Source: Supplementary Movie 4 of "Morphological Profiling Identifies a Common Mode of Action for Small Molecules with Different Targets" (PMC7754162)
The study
The authors use the cell painting assay, which compares compounds by the changes they cause in stained cells, to look for compounds resembling the iron chelator deferoxamine. They then examine selected compounds in live human osteosarcoma U-2OS cells.

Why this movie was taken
It is part of the live-cell follow-up of the selected compounds. U-2OS cells were treated with 10 µM deferoxamine; a separate movie shows the 0.3 % DMSO control. Single panel from an IncuCyte S3 imager: unstained cells in grey, with propidium iodide in the medium (red), which marks dead cells. One image every 2 h for 72 h; the clock is printed bottom right (days, hours, minutes). Scale bar 400 µm; field 1.75 x 1.29 mm.

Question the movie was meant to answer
How do cell growth, cell division and cell death proceed over three days with this treatment?

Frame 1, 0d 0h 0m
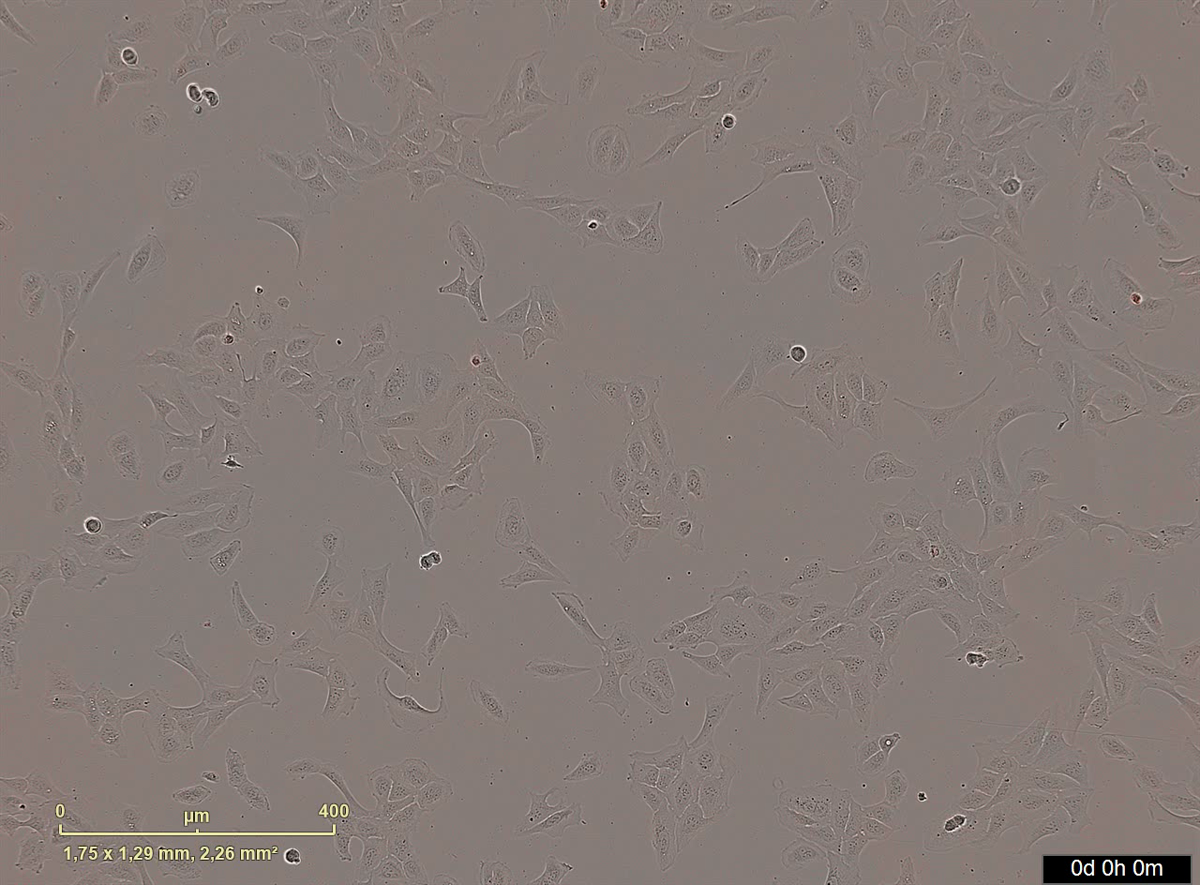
U-2OS osteosarcoma cells are growing here as a sparse, asynchronous, adherent population with ample space to divide. Most are spread flat as polygons or spindles, some trailing long tails, with nuclei and nucleoli visible; open substrate separates loose clusters that probably include sister cells. A few have rounded up and turned refractile, including paired bodies that look like late division. In single frames, rounding could also mean poor attachment or early death, but most lack propidium iodide signal, so their membranes are still intact. The dye enters only when the plasma membrane fails, and it marks just a few small, shrunken bodies, a low background of death.

Normally these cells round for mitosis, split and respread about once a day, filling such gaps over three days. If the treatment is deferoxamine, as inferred, it will chelate iron. Ribonucleotide reductase needs an iron centre to make deoxynucleotides, so in other work chelation stalls cells in late G1 or S phase; it also stabilises HIF-1α by inhibiting iron-dependent prolyl hydroxylases. U-2OS cells retain wild-type p53, which could reinforce arrest or promote death. This frame shows no evident drug effect and serves as the baseline: the test is whether mitotic rounding fades, and whether arrested cells survive or take up dye.

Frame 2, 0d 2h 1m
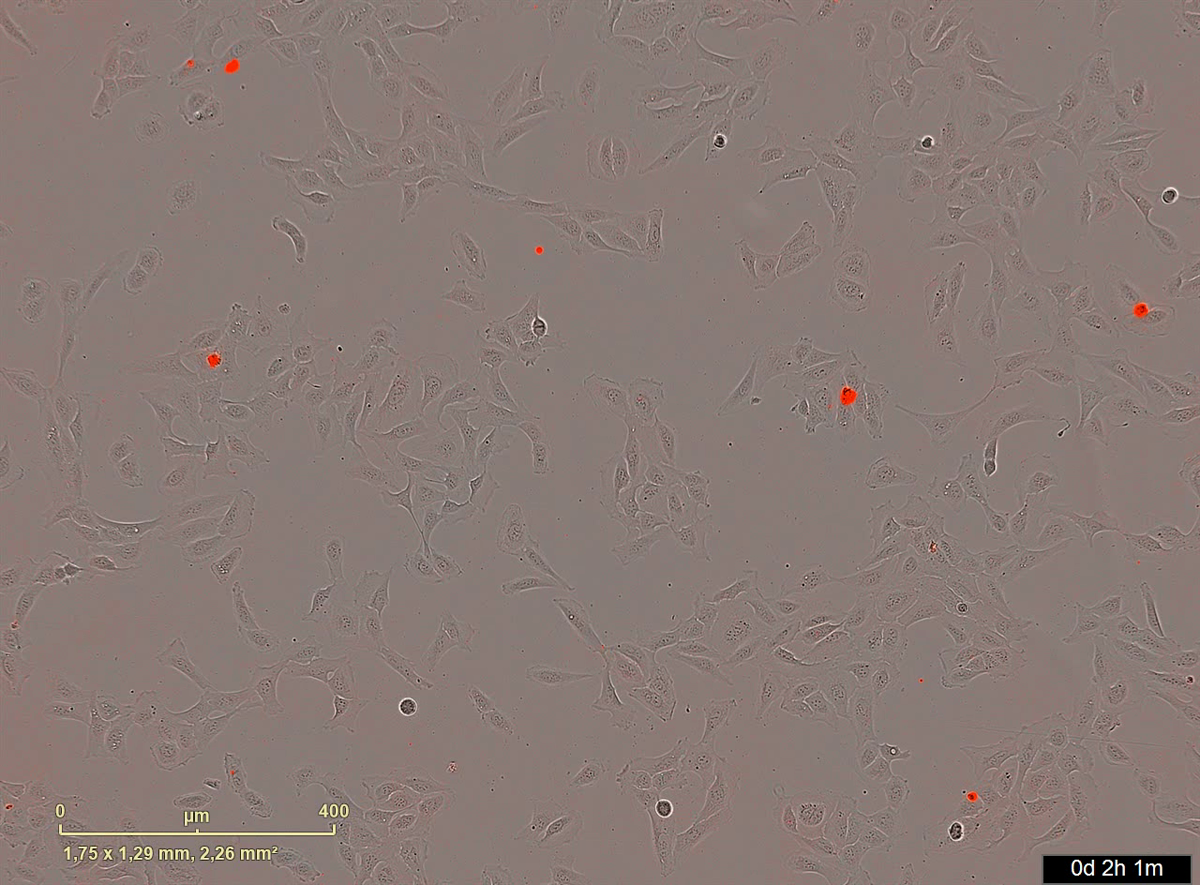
The population is still cycling, and two hours is too short to show whether a drug is blocking division. Some paired, refractile bodies from the first frame have given way to adjacent flat cells, most plausibly daughters that completed division and respread. Other cells are newly rounded without dye, including some in the lower half of the field; at this sampling, mitosis is likely but not proven. One spindle cell right of centre has pulled in to a compact, two-lobed body and excludes propidium iodide. It could be rounding for division or detaching.

Several bodies are now strongly propidium iodide-positive, but this is not a burst of killing. The small body between flat cells near the right edge was already faintly marked, so its brightening probably reflects dye binding to exposed nucleic acid, and the first frame may have under-reported deaths. One positive body sits in a cluster beside which a dye-negative round cell lay earlier; that could be the same cell losing membrane integrity, or a different one. Most cells remain spread and dye-free. If this is deferoxamine, cells already past S phase could still divide.

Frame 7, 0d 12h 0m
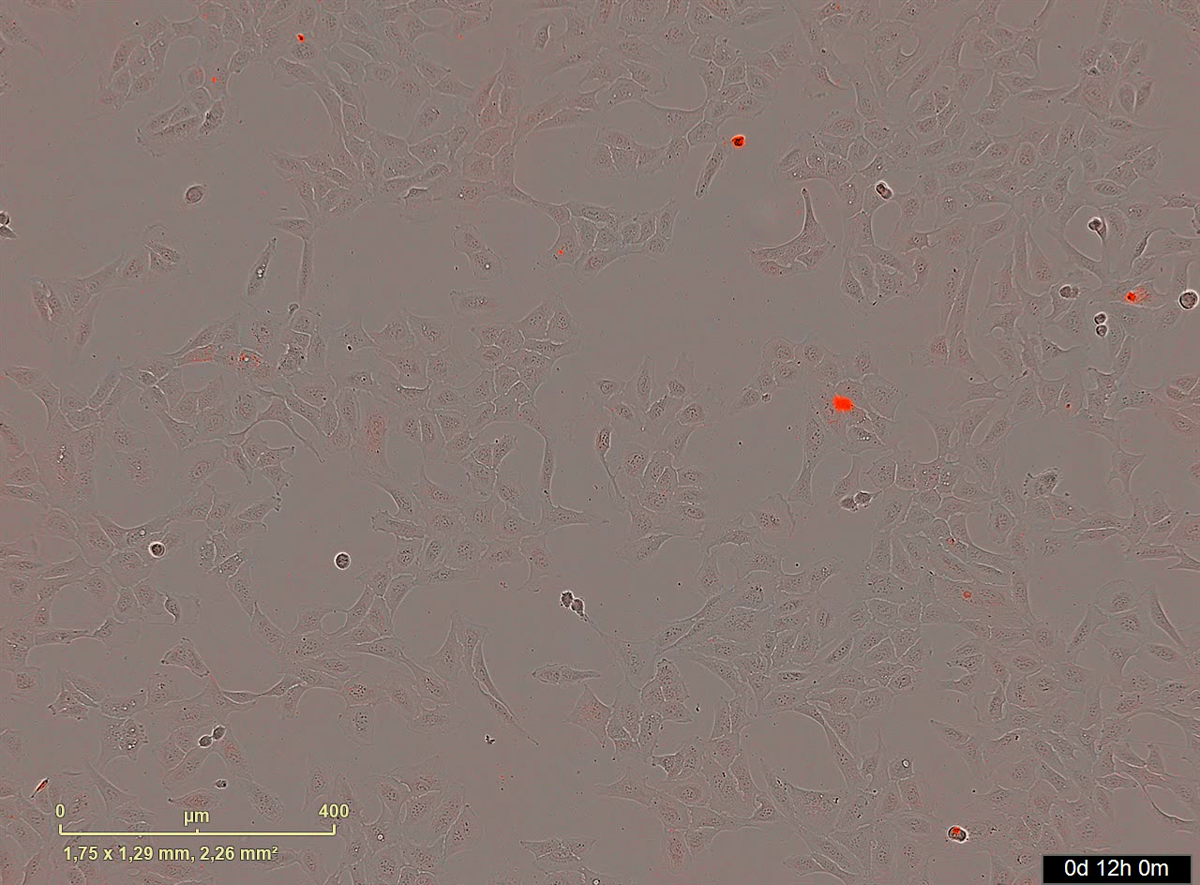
The U-2OS cells are still dividing, and over these ten hours the population has clearly grown. Rounded cells and touching pairs kept appearing and were usually replaced by flat neighbours within a frame or two, as expected when daughters separate and respread. Spread cells now fill much of the earlier open substrate, though migration probably helps. Rounded figures peaked at about twenty in the field at 8 to 10 h and are down to about half that now; one lower sample does not establish arrest.

If this is deferoxamine, continued division is compatible with S-phase inhibition: cells that had already copied most of their DNA can still finish G2 and mitosis, and this chelator crosses membranes poorly (PMC3775231), so iron depletion should lag.

Death remains sporadic. Several propidium iodide-positive remnants have faded or dispersed, so the dye count is not cumulative. A new positive body lies in the upper field. One two-lobed cell at lower right has stayed rounded since 0 h without ever respreading, far too long for a normal mitosis, and now overlaps dye; it is probably dying, although a small positive corpse lay against it and may account for the signal.

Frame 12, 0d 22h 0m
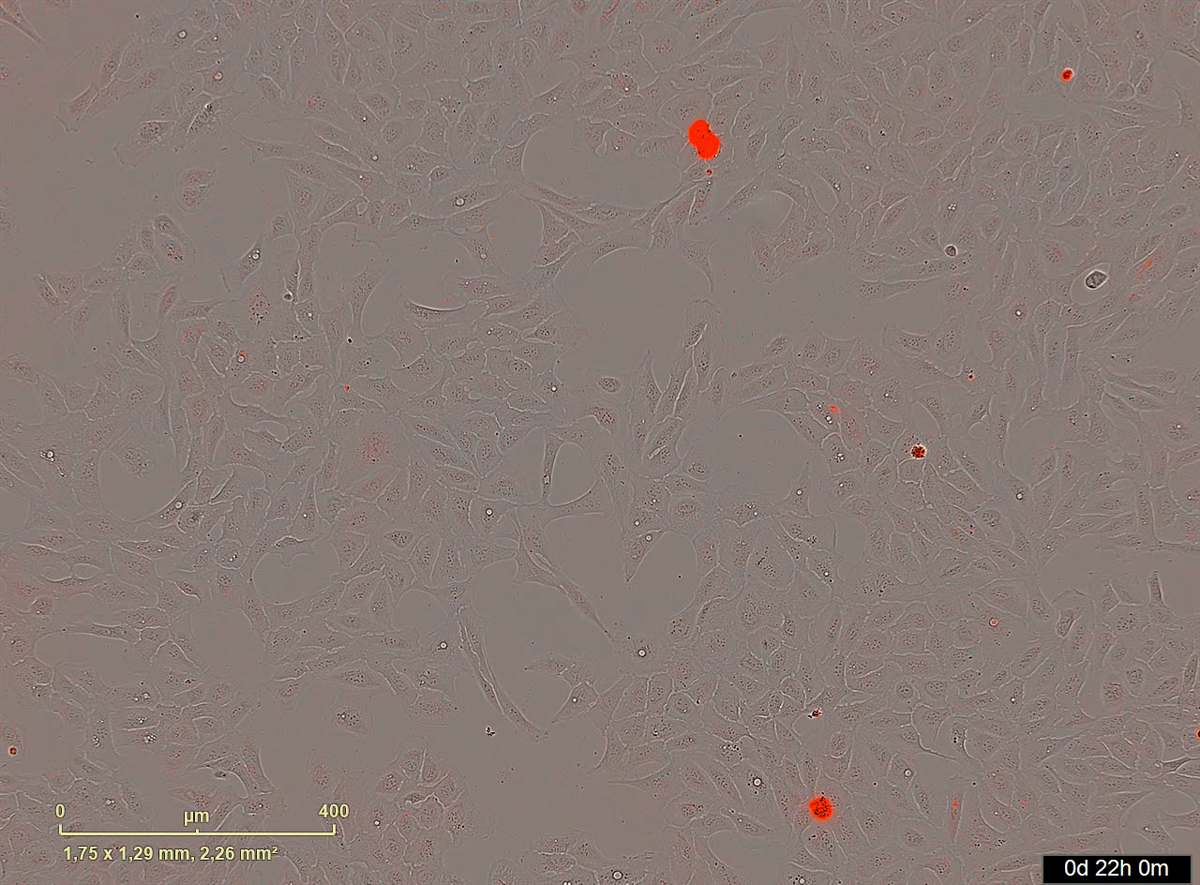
The U-2OS population is ceasing to enter mitosis while most cells stay alive. Rounded cells and touching pairs, still fairly common at 12 to 14 h, thin to about five by 16 h and one or two by 20 to 22 h. The dip at 12 h, which I treated cautiously, now looks like the start of this decline. Open substrate remains, so crowding is an unlikely cause. A delayed fade fits a late G1 or S-phase block: cells already past it finish dividing, and few follow. Deferoxamine starving ribonucleotide reductase of iron would do this, but division images alone cannot identify the drug or place the block; a G2 block acting from the start should have emptied mitosis within a few hours.

Death is still sporadic. A cell low in the field is rounded and blebbed at 16 h with almost no dye, then propidium iodide-positive by 18 h, as in apoptosis followed by membrane failure. A second blebbed body, right of centre, is already partly positive when it appears at 20 h. The compact upper corpse gives way within two hours to a much larger two-lobed signal at 20 h. No blebbed or rounded cell lay beside it at 18 h, so this could be nucleic acid spilling from that corpse or another dead cell settling there. Most flat cells exclude dye, indicating arrest more than killing.

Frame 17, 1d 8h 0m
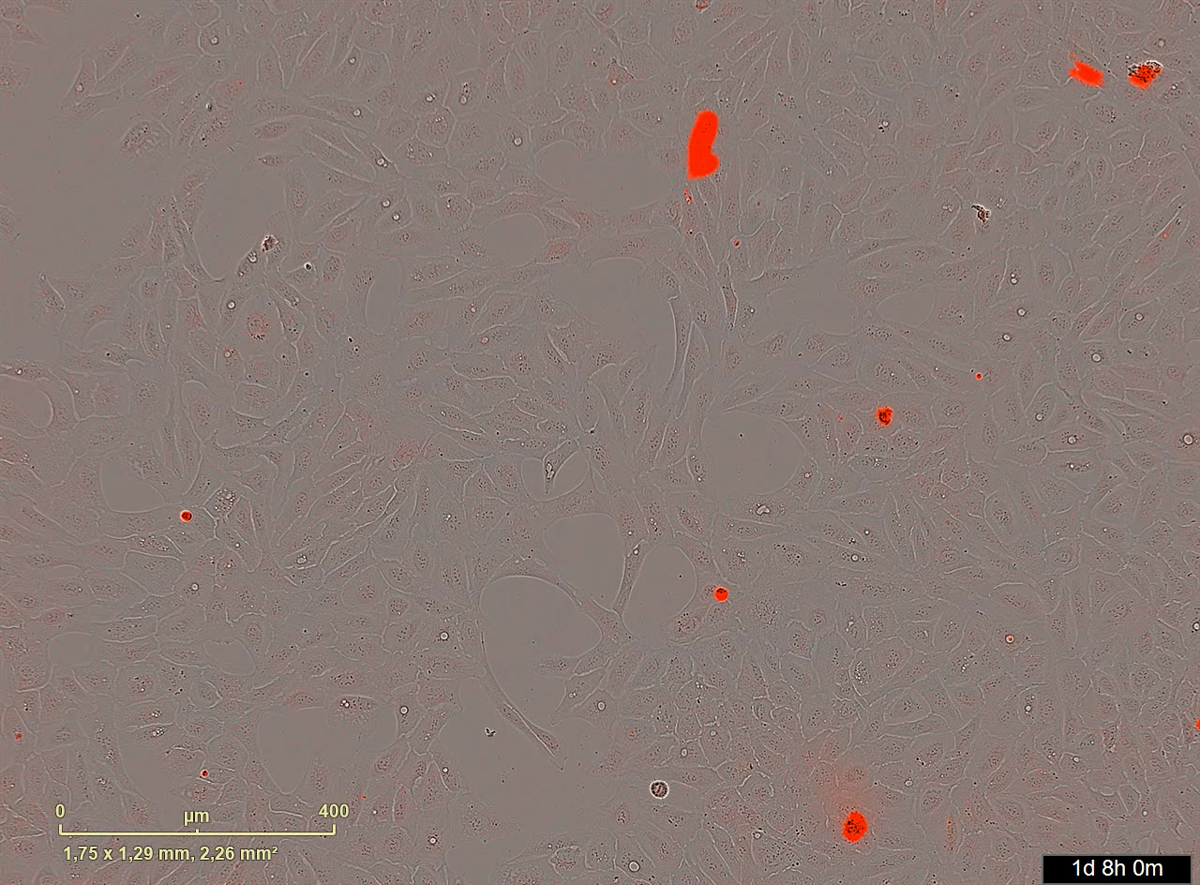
The U-2OS population remains largely arrested but viable, now with a slow trickle of apoptosis. Only isolated refractile, dye-free round cells appear between 22 and 32 h, such as the one low in the field now. At least one is probably a late mitosis: a rounded pair in the lower middle of the field at 28 h has given way to flat neighbours by 30 h. Nothing suggests that division has resumed. Gaps nevertheless narrow, so flat cells are probably spreading and migrating into them. Arrested cells often keep making protein and enlarge without dividing, though I have not measured cell size here.

Death keeps the order first seen at 16 to 18 h. A cell at upper right is blebbed and dye-free at 28 h, stained in one lobe at 30 h and strongly propidium iodide-positive by 32 h; one at far left is blebbed at 26 h and takes up dye from 28 h. Blebbing before membrane failure fits apoptosis followed by secondary necrosis. Two more blebbed bodies still exclude dye, so the dye count lags. The large upper signal is drawn out at 28 h toward a rounded cell at its tip. That cell is gone by 30 h with flat cells in its place, so it more likely respread than died, and its rounding may have pulled the sticky remains along. Prolonged replication stress could trigger the deaths, but so few cannot establish it.

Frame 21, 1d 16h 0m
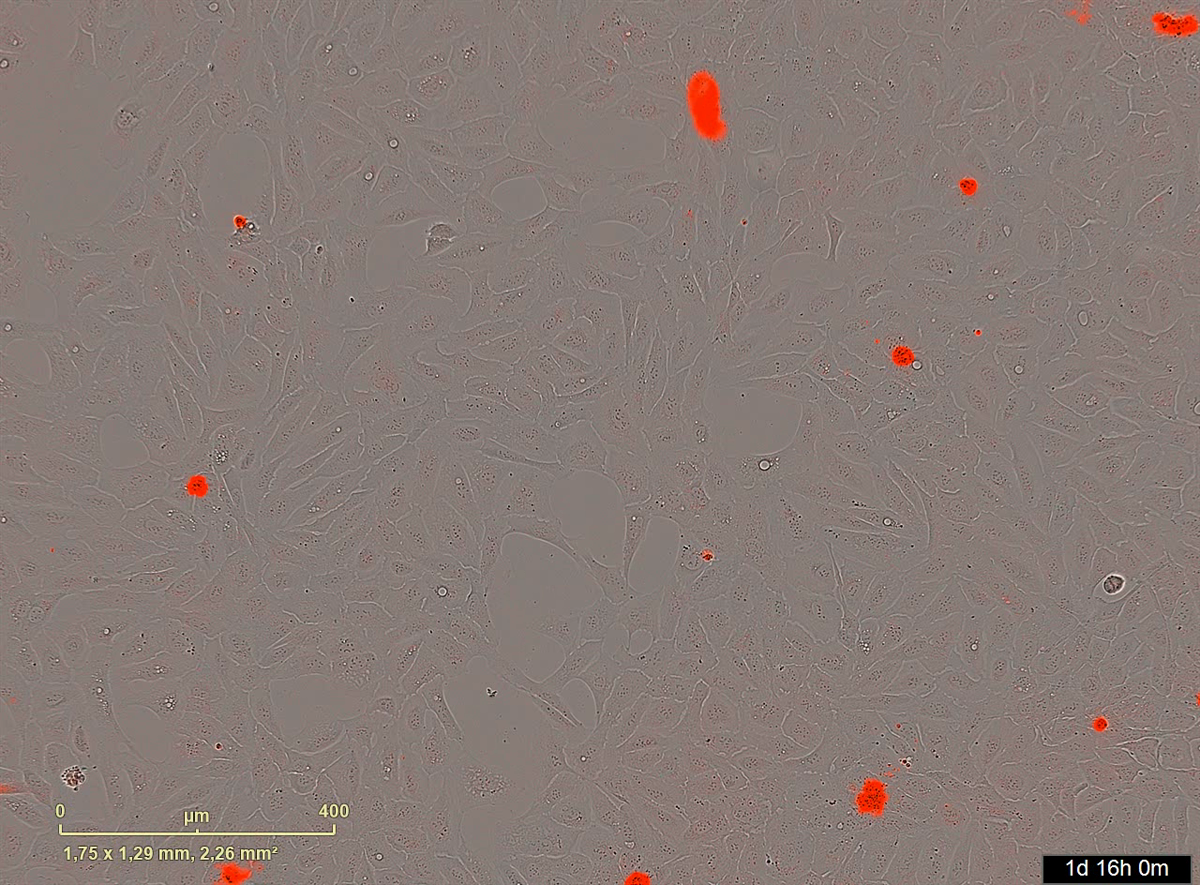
The U-2OS population stays mostly arrested and alive, but the arrest is leaky. At upper right a flat cell at 34 h is a cleaved, dye-free pair at 36 h, still inside the footprint it rounded from, and flat cells occupy the site at 38 h: a completed division. Another round cell near the top edge at 34 h is gone by 36 h, and one near the right edge now has a dark bar across it resembling a metaphase plate. If this is deferoxamine, a few cells may retain enough iron for ribonucleotide reductase to let them finish S phase slowly.

Apoptosis continues at a trickle. Both blebbed, dye-free bodies from 32 h have since admitted propidium iodide, one by 34 h and the other, at upper left, by 38 h, strengthening the blebbing-then-membrane-failure order. Another blebbed body now excludes dye at lower left. Several older corpses swell, as in secondary necrosis, while others fade. The positive bodies at the bottom edge came into view when the whole field shifted by about 55 µm between 38 and 40 h, so they are not counted as new deaths.

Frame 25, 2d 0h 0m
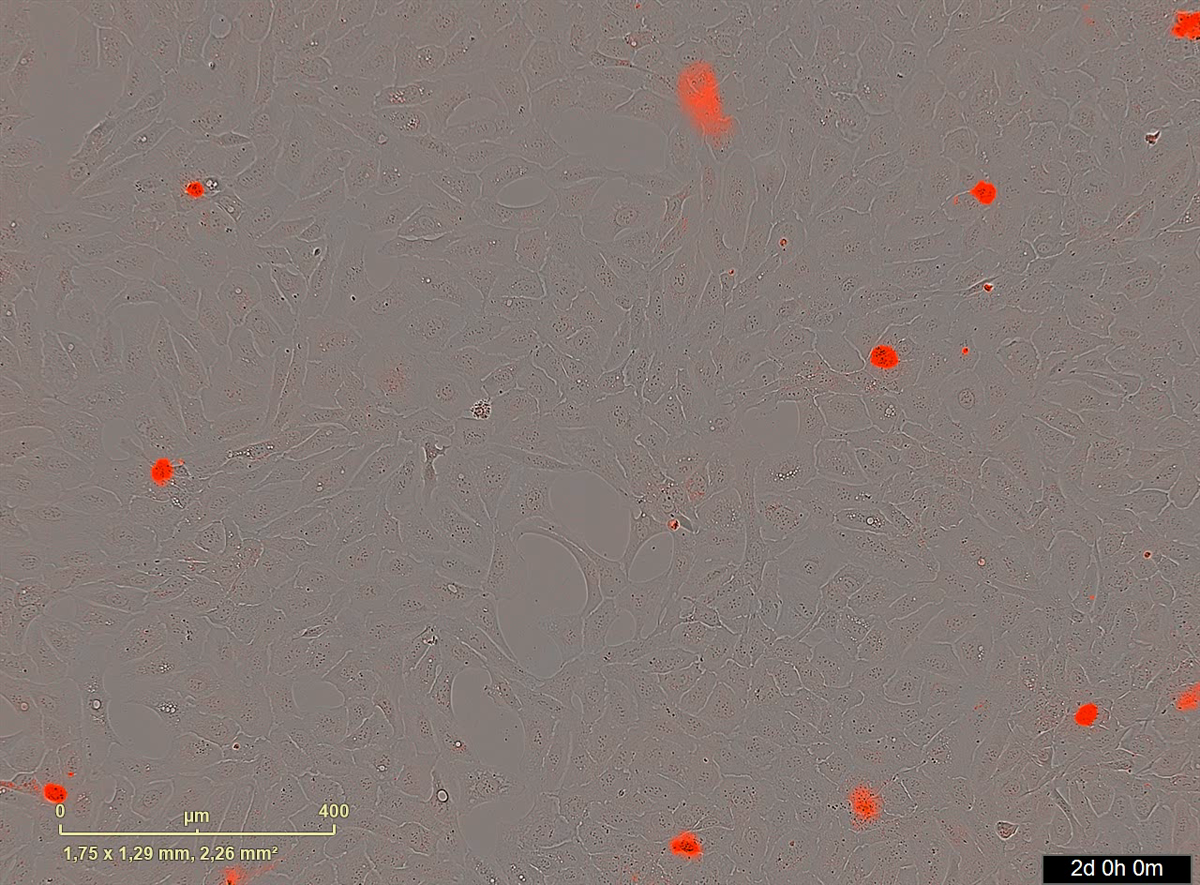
The U-2OS population stays mostly non-dividing and alive at two days, with division still leaking through. The round cell with the metaphase-like bar has gone by 42 h without dye appearing there, consistent with mitosis and respreading, though daughters cannot be identified. Dye-free round cells, some closely paired, appear at 44 and 46 h, but almost none remain at 48 h; one close pair beside a corpse right of centre at 46 h has been replaced by flat cells, as daughters would be. Gaps persist, so crowding alone still cannot explain the low division rate.

Apoptosis continues slowly: the blebbed lower-left cell compacts and admits propidium iodide by 42 h, then its signal enlarges as the corpse swells. Near the centre, another blebbed body still excludes dye, and a nearby spindle cell has retracted, though its fate is open. The large upper corpse becomes diffuse from about 44 h, and flat living cells show through it, probably because its nucleic acid is breaking down or dispersing, so signal loss does not mean recovery. Individual corpses now drift in different directions, suggesting transport by the motile neighbours they stick to.

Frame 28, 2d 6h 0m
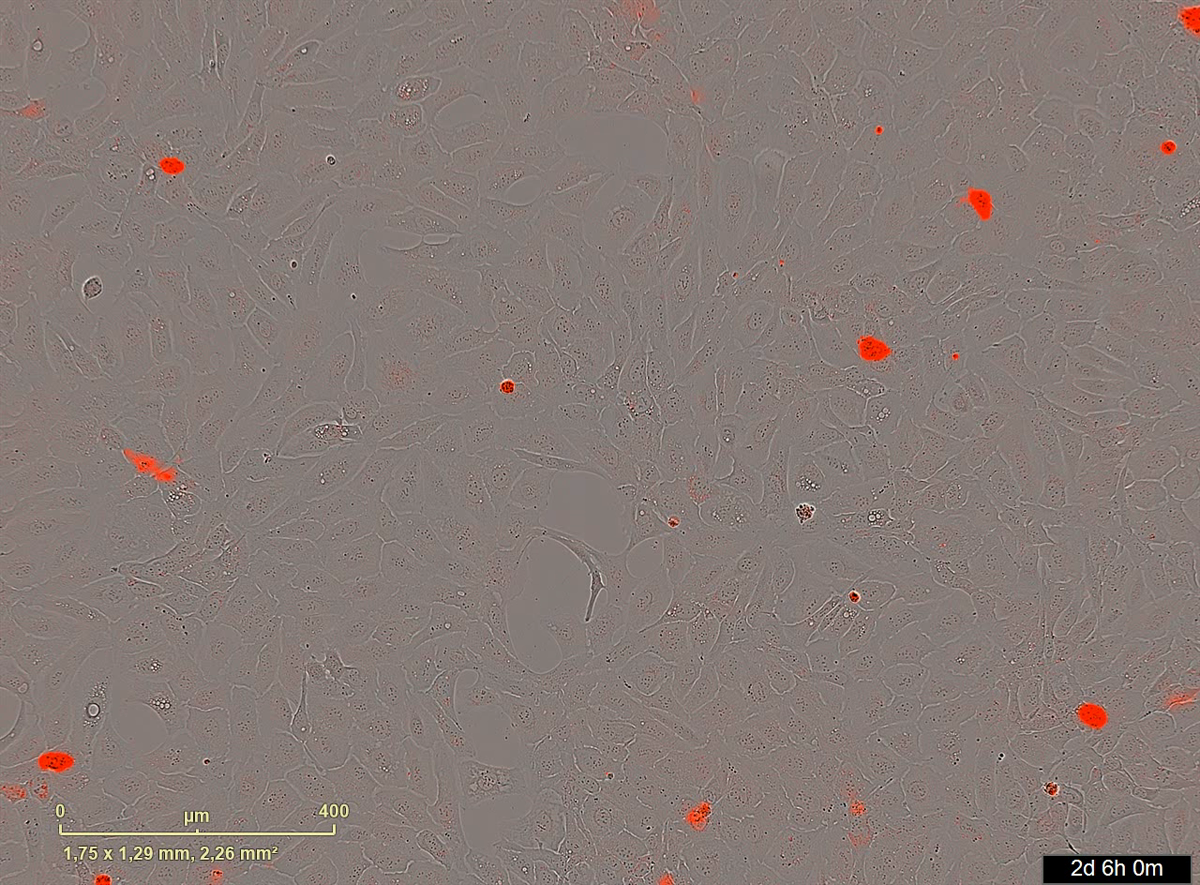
The U-2OS population remains mostly arrested and viable, with rare division and continuing apoptosis. Isolated round, dye-free cells appear at 50 and 52 h, and each is gone from its place by the next frame without leaving a dye-positive body, consistent with mitosis or brief detachment; daughters cannot be followed. The retracted central spindle cell likewise leaves no corpse, so it probably respread.

Apoptotic cells again lose membrane integrity after blebbing. The central blebbed body compacts and is clearly propidium iodide-positive by 52 h; another, right of centre, blebs at 50 h and admits dye by 52 h, so this step can take about two hours. A new blebbed body nearby shows little dye.

Old corpses break down: the large upper one has almost vanished, and one at left is drawn out, perhaps by motile neighbours. Several attached cells keep clear vacuoles, possibly from stress or engulfed debris, yet exclude dye. The dye-positive count therefore balances new deaths against corpse loss and underestimates cumulative death.

